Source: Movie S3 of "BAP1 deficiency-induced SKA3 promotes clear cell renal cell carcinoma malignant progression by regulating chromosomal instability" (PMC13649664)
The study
The authors work on clear cell renal cell carcinoma, a kidney cancer. They raise or lower the amount of SKA3, a protein of the spindle and kinetochore-associated complex, in human renal cancer cell lines and examine growth, cell division and chromosomes.

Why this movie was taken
It is one of a set of live recordings of mitosis; another movie in the set shows empty-vector control cells. Here the cells stably express extra SKA3 fused to GFP (green, the SKA3 protein) and H2B-mCherry (red, histone, so chromosomes and nuclei). The lines made for this imaging were 769-P and 786-O; which one is shown is not stated. Single panel, two colours merged, Zeiss Lattice Lightsheet 7, 40x water-immersion objective, 37 °C. The methods give one image every 5 min for 12 h in total; no clock is printed, the file has only about 25 distinct frames, and the stretch of the recording it covers is not stated. Scale bar 20 µm.

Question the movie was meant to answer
How do the chromosomes and the SKA3-GFP signal behave over time in cells with extra SKA3, and does division look normal?

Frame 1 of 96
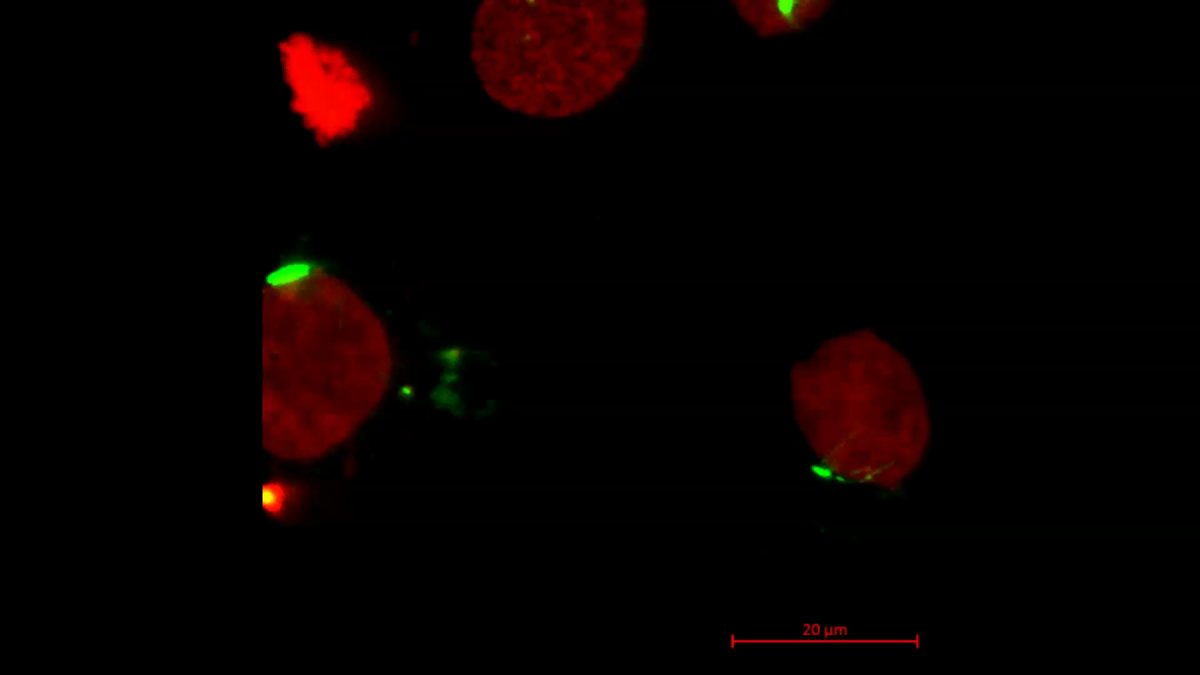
SKA3 belongs to the SKA complex (SKA1, SKA2, SKA3), which other work shows is recruited to outer kinetochores by the Ndc80 complex in mitosis. It helps kinetochores hold on to growing and shrinking microtubules, so that chromosomes align, the spindle checkpoint is satisfied and sister chromatids separate evenly. The experiment asks whether excess SKA3 disturbs this, for example through delayed alignment, lagging chromosomes or failed division.

Most cells here are in interphase: H2B-mCherry fills smooth-edged nuclei, about 15 to 20 µm across, with decondensed chromatin. One of these nuclei is coarsely mottled, so its chromatin may already be condensing in early prophase. Another cell is plainly in mitosis, its chromosomes compacted into a bright, ragged band roughly 13 µm long. This could be a metaphase plate seen obliquely or one chromosome set of a late-mitotic cell whose sister set is out of view; no SKA3-GFP pole is visible beside it to decide.

In interphase cells SKA3-GFP instead gathers beside the nucleus. One deposit is a rod about 5 µm long, far larger than a centrosome; another cell has a smaller patch with fine threads running across the nucleus. As SKA binds microtubules, the threads are probably decorated microtubule bundles, and the rod either a denser bundle or aggregated excess protein. A small compact body carrying both labels, cut off by the field edge, may be condensed chromatin from a dying cell.

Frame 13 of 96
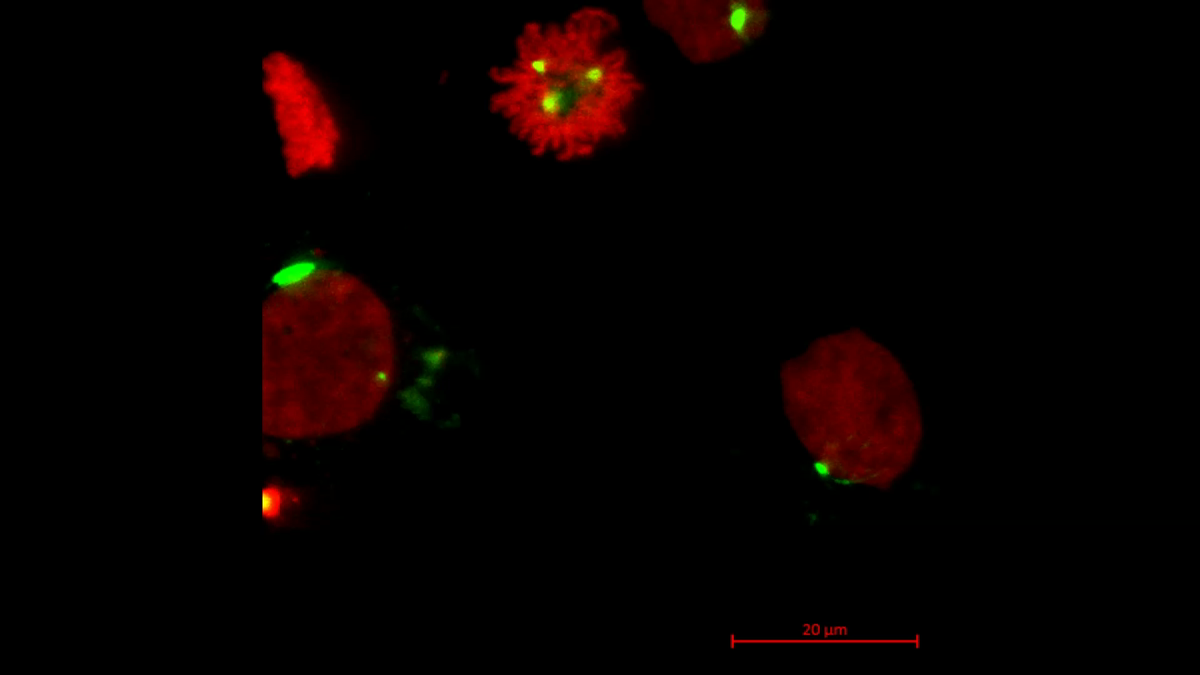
A second cell has entered mitosis. Its mottled chromatin first condensed into threads within a round outline, and these have now become a rosette of chromosomes with arms pointing outward. This fits prometaphase after envelope breakdown, seen roughly down the spindle axis: microtubules hold centromeres near the middle while chromokinesins push the arms away.

SKA3-GFP now lies inside the rosette as three bright spots and a central haze. The haze is probably spindle microtubules. The spots are too few and too large for individual kinetochores, so they could be spindle poles, which would raise the possibility of a multipolar spindle, or carried-over SKA3 aggregates.

The first mitotic cell's chromosome mass has become smoother and slightly longer, and its H2B-mCherry has dimmed by at least a fifth, while the second cell's chromatin has brightened. This fits a late-mitotic daughter starting to decondense better than a metaphase plate tightening, although rotation could alter its outline and no sister set is in view. The perinuclear rod persists almost unchanged, suggesting a stable assembly, while the threads over the other nucleus look fainter but are still present.

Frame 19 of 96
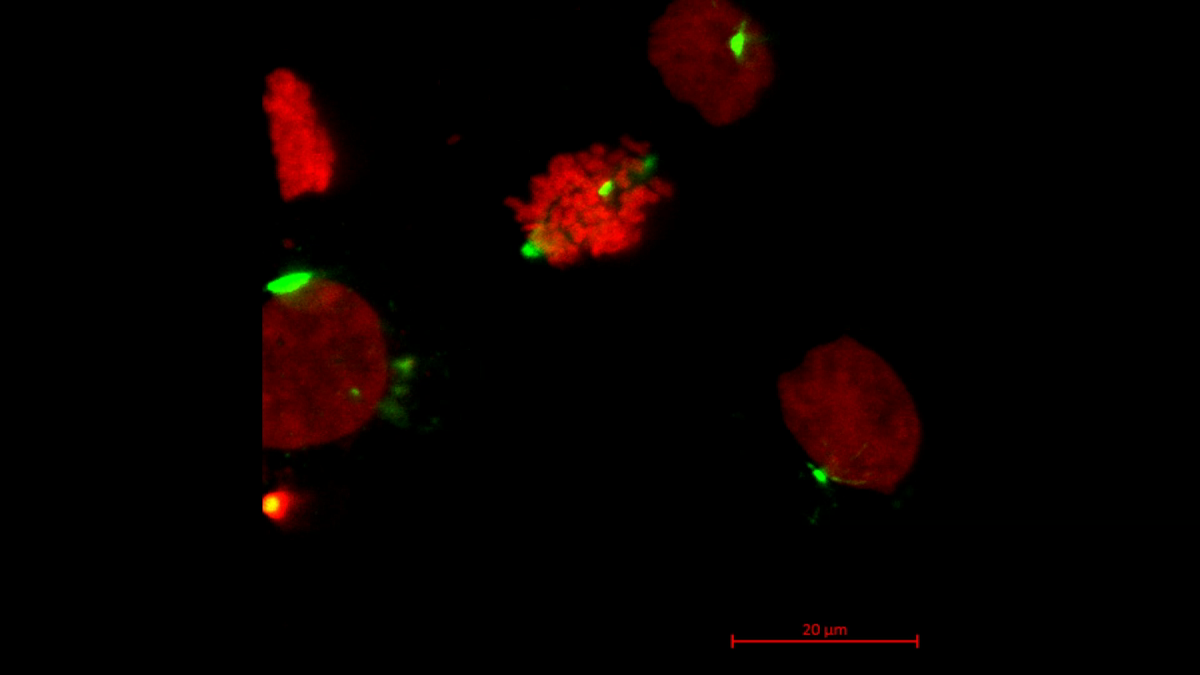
The second mitotic cell appears to be building a two-ended spindle and moving its chromosomes from the rosette into a denser, still unaligned prometaphase mass. Its chromosomes look shorter and thicker, as expected from continued condensation, although a tilting spindle could also change the outline. SKA3-GFP now marks opposite ends of the mass, about 15 µm apart, with haze running inward from each. This fits poles pushed apart by motors, with SKA3 on nearby spindle microtubules. One end is much dimmer, and a third compact spot lies among the chromosomes about 5 µm from it, nearly on the line joining the ends: it may be an extra pole or an SKA3 aggregate, so multipolarity remains open.

The first mitotic cell's chromosome mass keeps dimming, smoothing and lengthening, now to about 14 µm, without splitting. This strengthens the reading of a daughter set leaving mitosis rather than a plate held in metaphase.

In two interphase cells, threads extend from compact SKA3-GFP patches, supporting microtubules near an organizing centre. The large rod persists.

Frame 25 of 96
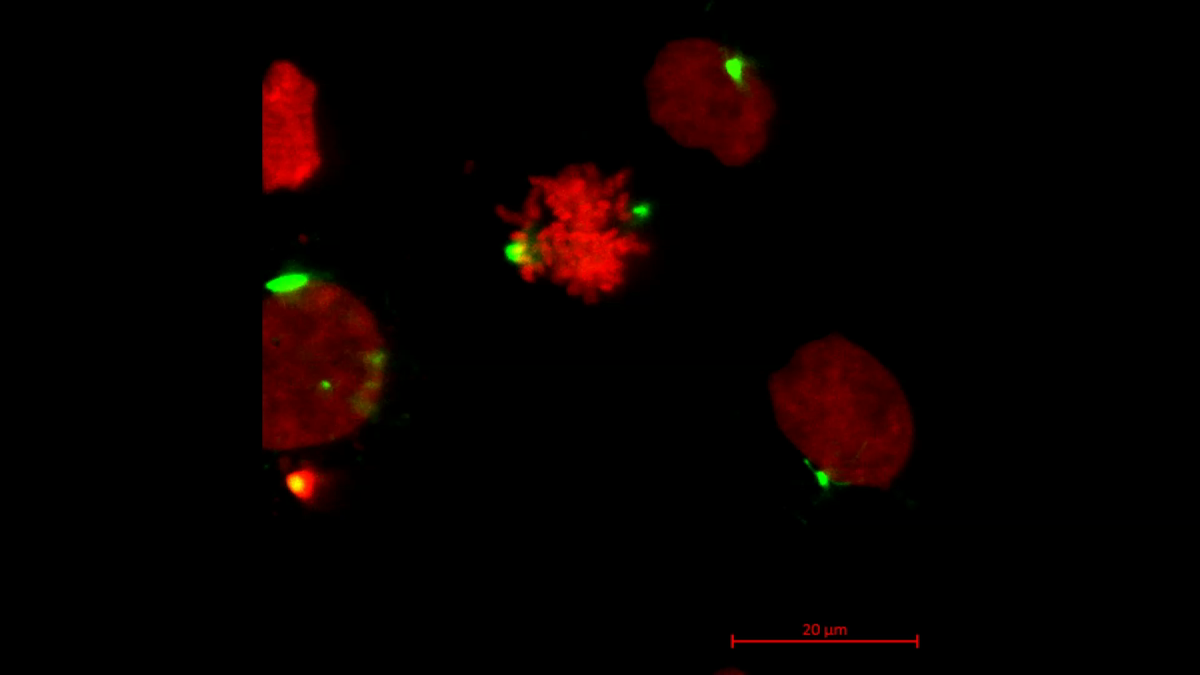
The second mitotic cell is now congressing its chromosomes. Most have gathered into a broad, ragged band between the two SKA3-GFP caps and roughly across the line joining them, as expected when kinetochores gain attachments to both poles. Alignment is incomplete: a few chromosomes remain beside one cap, and arms still project from the band. Such pole-side chromosomes are common in normal prometaphase, so they are not yet an error.

The caps are about 14 µm apart, against 15 before, while their axis turns, suggesting that the spindle has reached a fairly steady length and is rotating. SKA3 haze on the chromosome side of each cap still fits spindle microtubules. The third spot is no longer visible among the chromosomes, and the cap that had been dim is now about as large and bright as that spot was. The spot has therefore probably joined or become part of that pole, unless it left the focal plane. This favours a bipolar spindle without excluding a hidden pole.

The first mitotic cell's mass, now partly out of view, has a nearly smooth outline and still dimmer H2B-mCherry, as a reforming daughter nucleus would. The interphase SKA3 rod and patches persist.

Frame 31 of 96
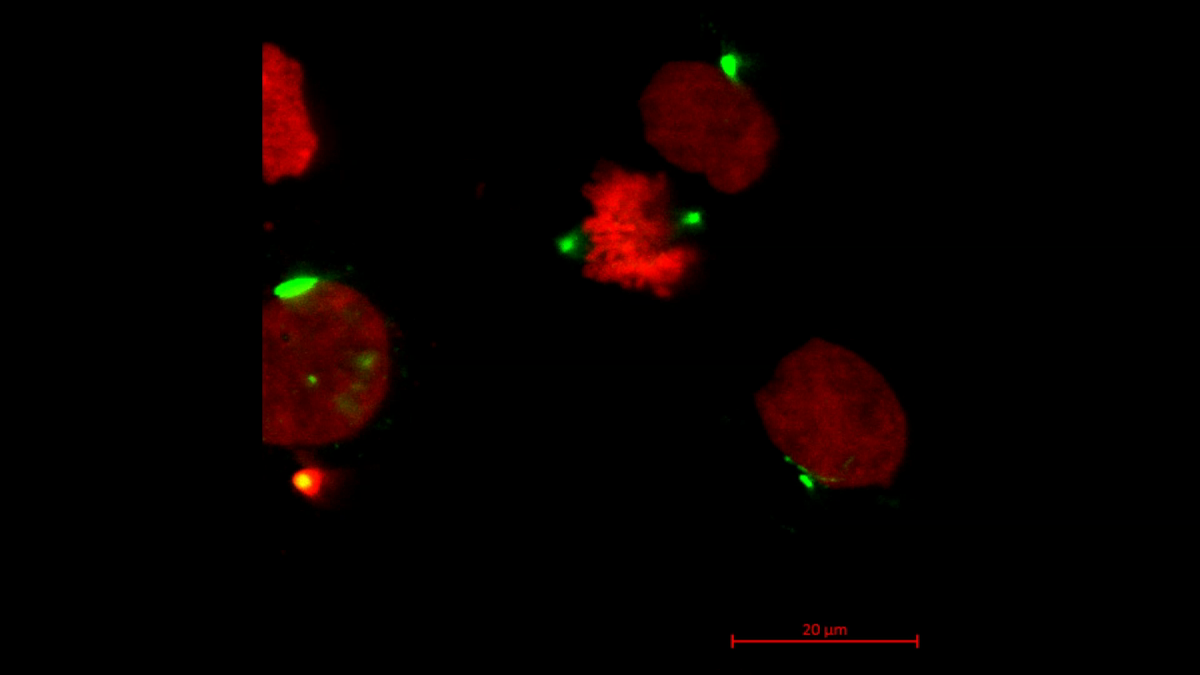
The second mitotic cell has drawn its pole-side chromosomes into the main group, so congression has advanced. Both SKA3-GFP caps now stand clear of chromatin, and the loose arms seen before have merged into a denser band between them. In its middle, chromatin strands run roughly parallel to the spindle axis. The band is still about 9 to 12 µm wide where a lobe reaches toward one pole, so the cell is either in late prometaphase or has a plate tilted to the view. No gap divides the chromosomes and the caps remain about 14 µm apart, so nothing indicates anaphase.

SKA3 haze still fans from both caps toward the chromosomes, fitting microtubules converging on two poles; the third spot has not reappeared, further favouring bipolarity. A much fainter speckle of SKA3 lies over the middle of the chromosome band, where kinetochores and the ends of their microtubules would be expected.

One interphase nucleus has shifted relative to its SKA3 patch, which now sits at its edge, suggesting a cytoplasmic assembly not fixed to the envelope. The large rod persists, and the first mitotic cell's mass keeps dimming, as expected if it is decondensing.

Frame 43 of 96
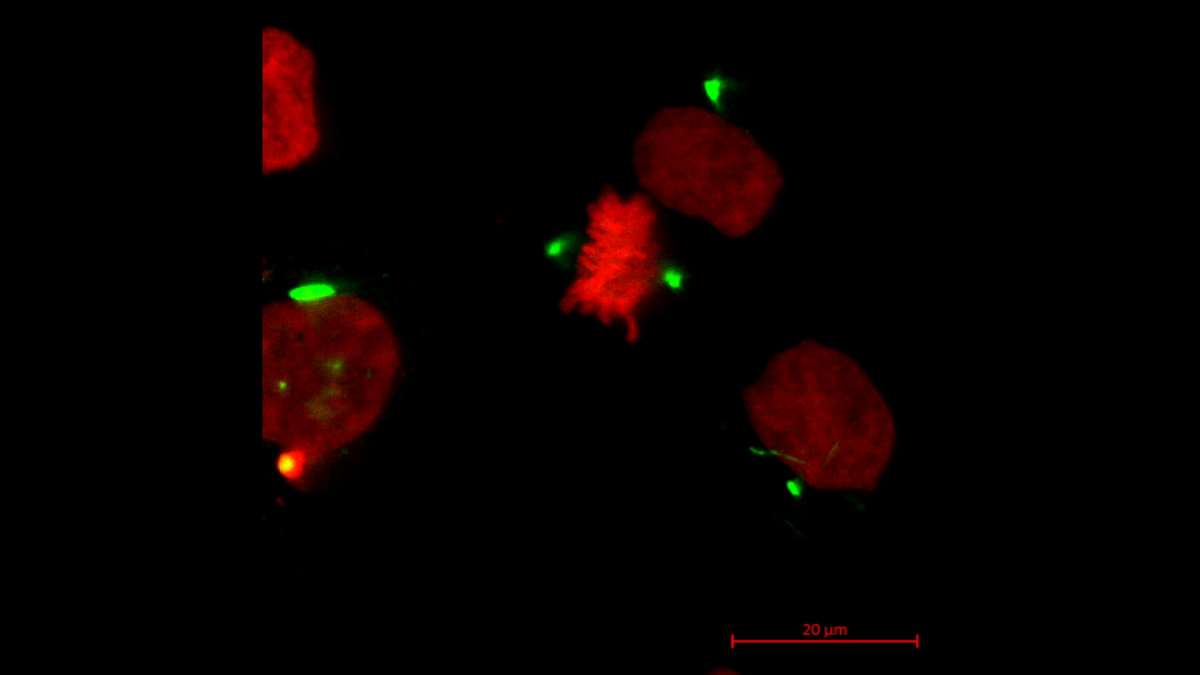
The second mitotic cell is finishing congression and now holds its chromosomes in a recognisable, still ragged metaphase-like plate. The lobe near one pole was drawn in first; an arm pointing at the other pole then joined the band, now about 7–8 µm thick and perpendicular to the pole axis. Balanced microtubule pulling and polar ejection forces probably produce this. One arm still trails from the plate's rim, which can occur in a normal plate. The spindle turned by about 25° with its chromosomes while the SKA3-GFP caps stayed about 13 µm apart, so the poles and plate behave as one connected structure. Neither anaphase nor a third pole is visible.

The first mitotic cell's mass now has a smooth, rounded outline, mottled interior and much dimmer H2B-mCherry. It is most likely a daughter nucleus reforming after a division whose other half lies outside the view.

In one interphase cell, the main SKA3 thread now extends farther past the nuclear edge and no longer reaches the compact patch, so it fits a free-standing microtubule bundle. Another cell's nucleus has pulled clear of its SKA3 patch, supporting a cytoplasmic assembly.

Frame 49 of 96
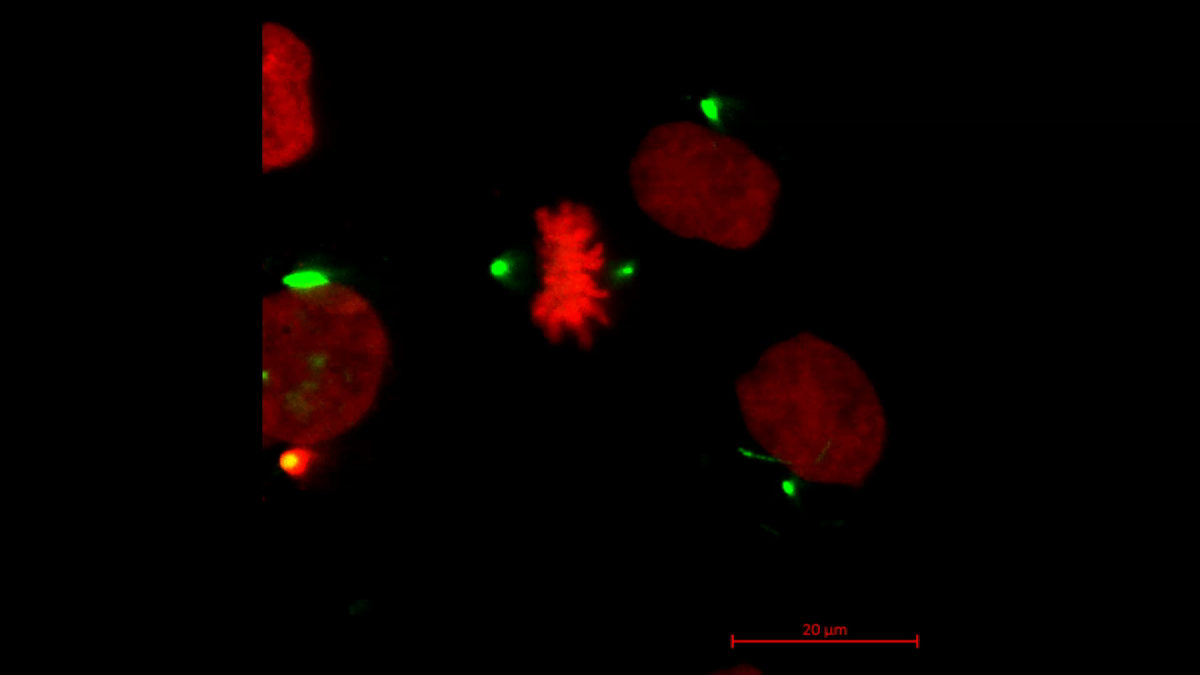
The second mitotic cell has tightened its chromosomes into a metaphase plate: the arm that trailed from the rim has been drawn in, and the band has narrowed to about 6–7 µm, square to the pole axis. This fits most sister kinetochores being attached to both poles, though a tilt could also change the width. Arms project mainly toward the dimmer pole, but no chromosome is visibly stranded there. No gap splits the plate and the SKA3-GFP caps remain about 13–14 µm apart, so anaphase has not begun. The spindle turned another 13° or so and moved about 5 µm with its chromosomes, probably through astral microtubule forces at the cortex.

Other work finds SKA at its highest on kinetochores at metaphase (PMC5703607). Here SKA3 is brightest by far at the poles and adjoining spindle, but a faint speckled signal also fills the middle of the plate and is missing from the projecting arms. That is where kinetochores and their microtubules should lie, so some SKA3 is probably on them, although single foci cannot be resolved.

The reforming nucleus at the field edge is smooth and slightly indented. The interphase SKA3 rod, threads and patches persist.

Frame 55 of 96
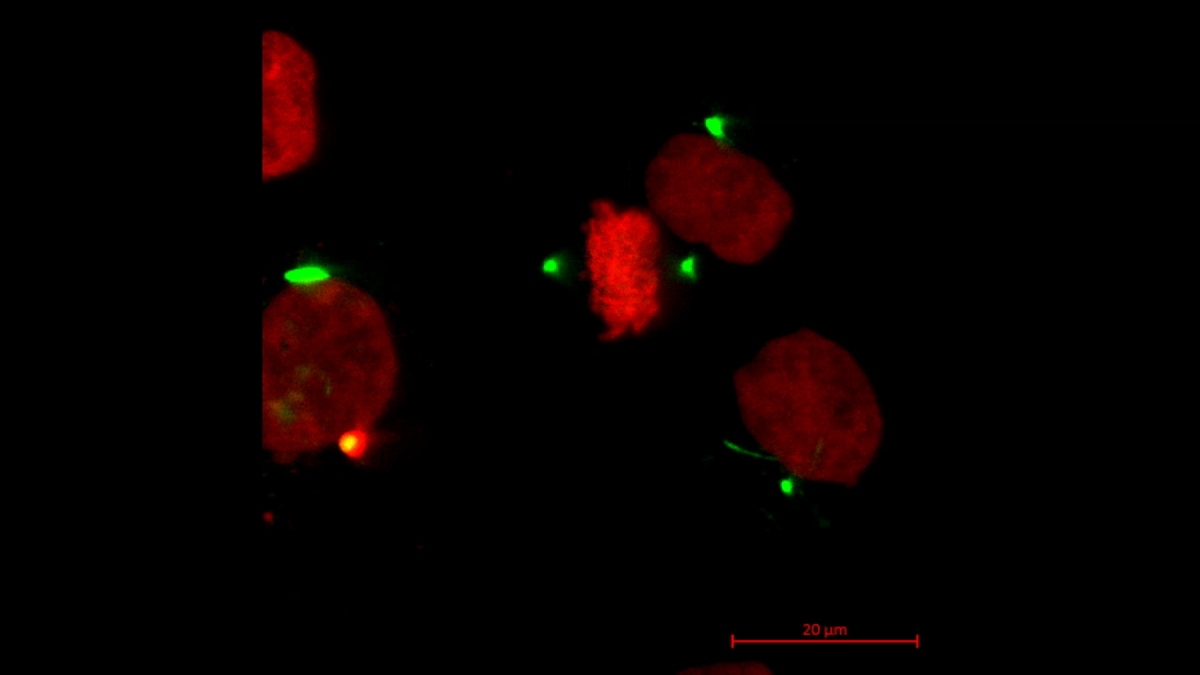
The second mitotic cell has packed its chromosomes into a denser, flatter-sided metaphase plate. The arms that projected toward one pole have been absorbed, leaving short arms mainly at the plate's two ends, and fine chromatin strands now run roughly along the spindle axis. The poles, marked by the SKA3-GFP caps, are about 15 µm apart, roughly 1 µm more than before. The band is still 7–8 µm thick with no gap, so this could be a slightly tilted plate or the very start of sister separation; anaphase cannot yet be called.

The spindle has stopped turning but has moved about 6 µm with its chromosomes toward a neighbouring nucleus, probably as the rounded cell shifted. The formerly dimmer cap now nearly matches the other, suggesting it was partly out of focus rather than poor in SKA3. No third pole appears.

The body carrying both labels moved about 7 µm along the adjacent nucleus, so it is not anchored there. One interphase SKA3 thread bowed and extended farther, as a flexible microtubule bundle could.

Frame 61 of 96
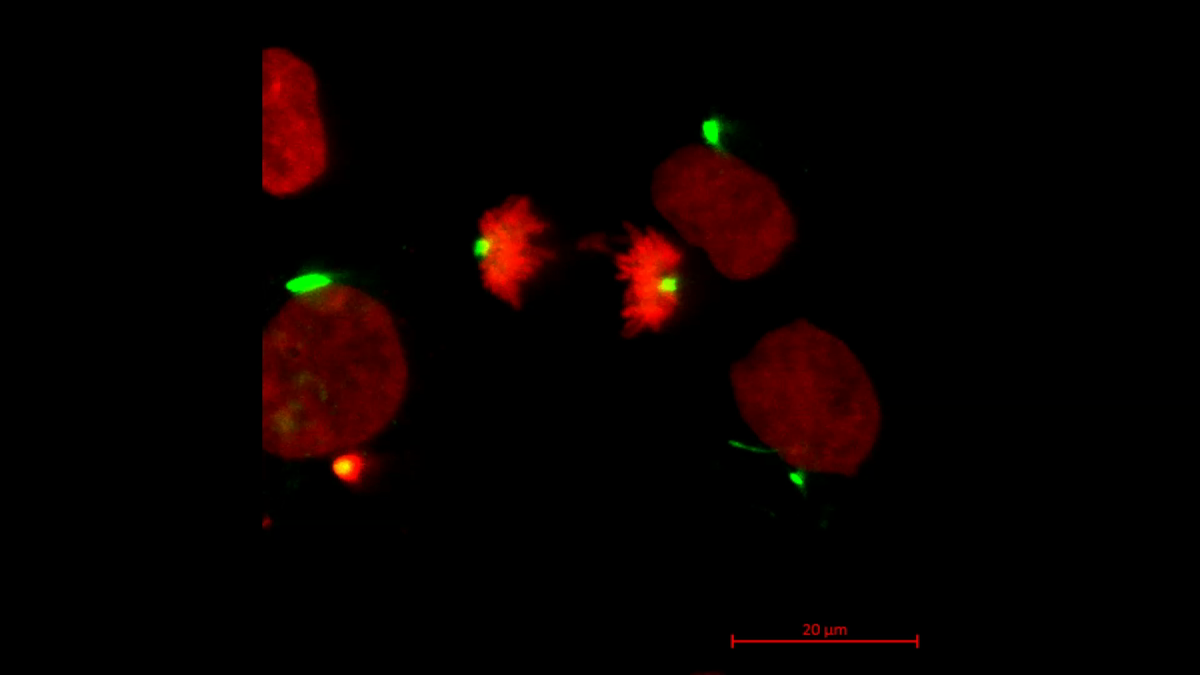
The second mitotic cell has entered anaphase, splitting its plate into two similarly sized chromosome sets whose centres are about 15 µm apart. This implies that the spindle checkpoint was satisfied and that APC/C activated separase to cut cohesin, although neither is imaged. Two movements contribute: each set has closed from about 7 µm to 2–3 µm from its SKA3-GFP-marked pole (anaphase A), while the poles have spread from about 15 to 20 µm (anaphase B). Arms trail toward the midzone, as expected when kinetochores lead.

A small, dim piece of chromatin lies between the sets, seemingly joined to one by a faint strand. It could be a lagging chromosome or merely a long trailing arm; it does not visibly span the gap, so I cannot call it a bridge.

SKA3 remains concentrated at the two poles, and its fainter signal has divided with the chromosomes: it now lies over the body of each set, not in the trailing arms, and is stronger than it was over the plate. This fits SKA3 on kinetochores and their shortened fibres, packed closer to the poles. No third pole appears, which strengthens bipolarity. The interphase rod and patches persist.

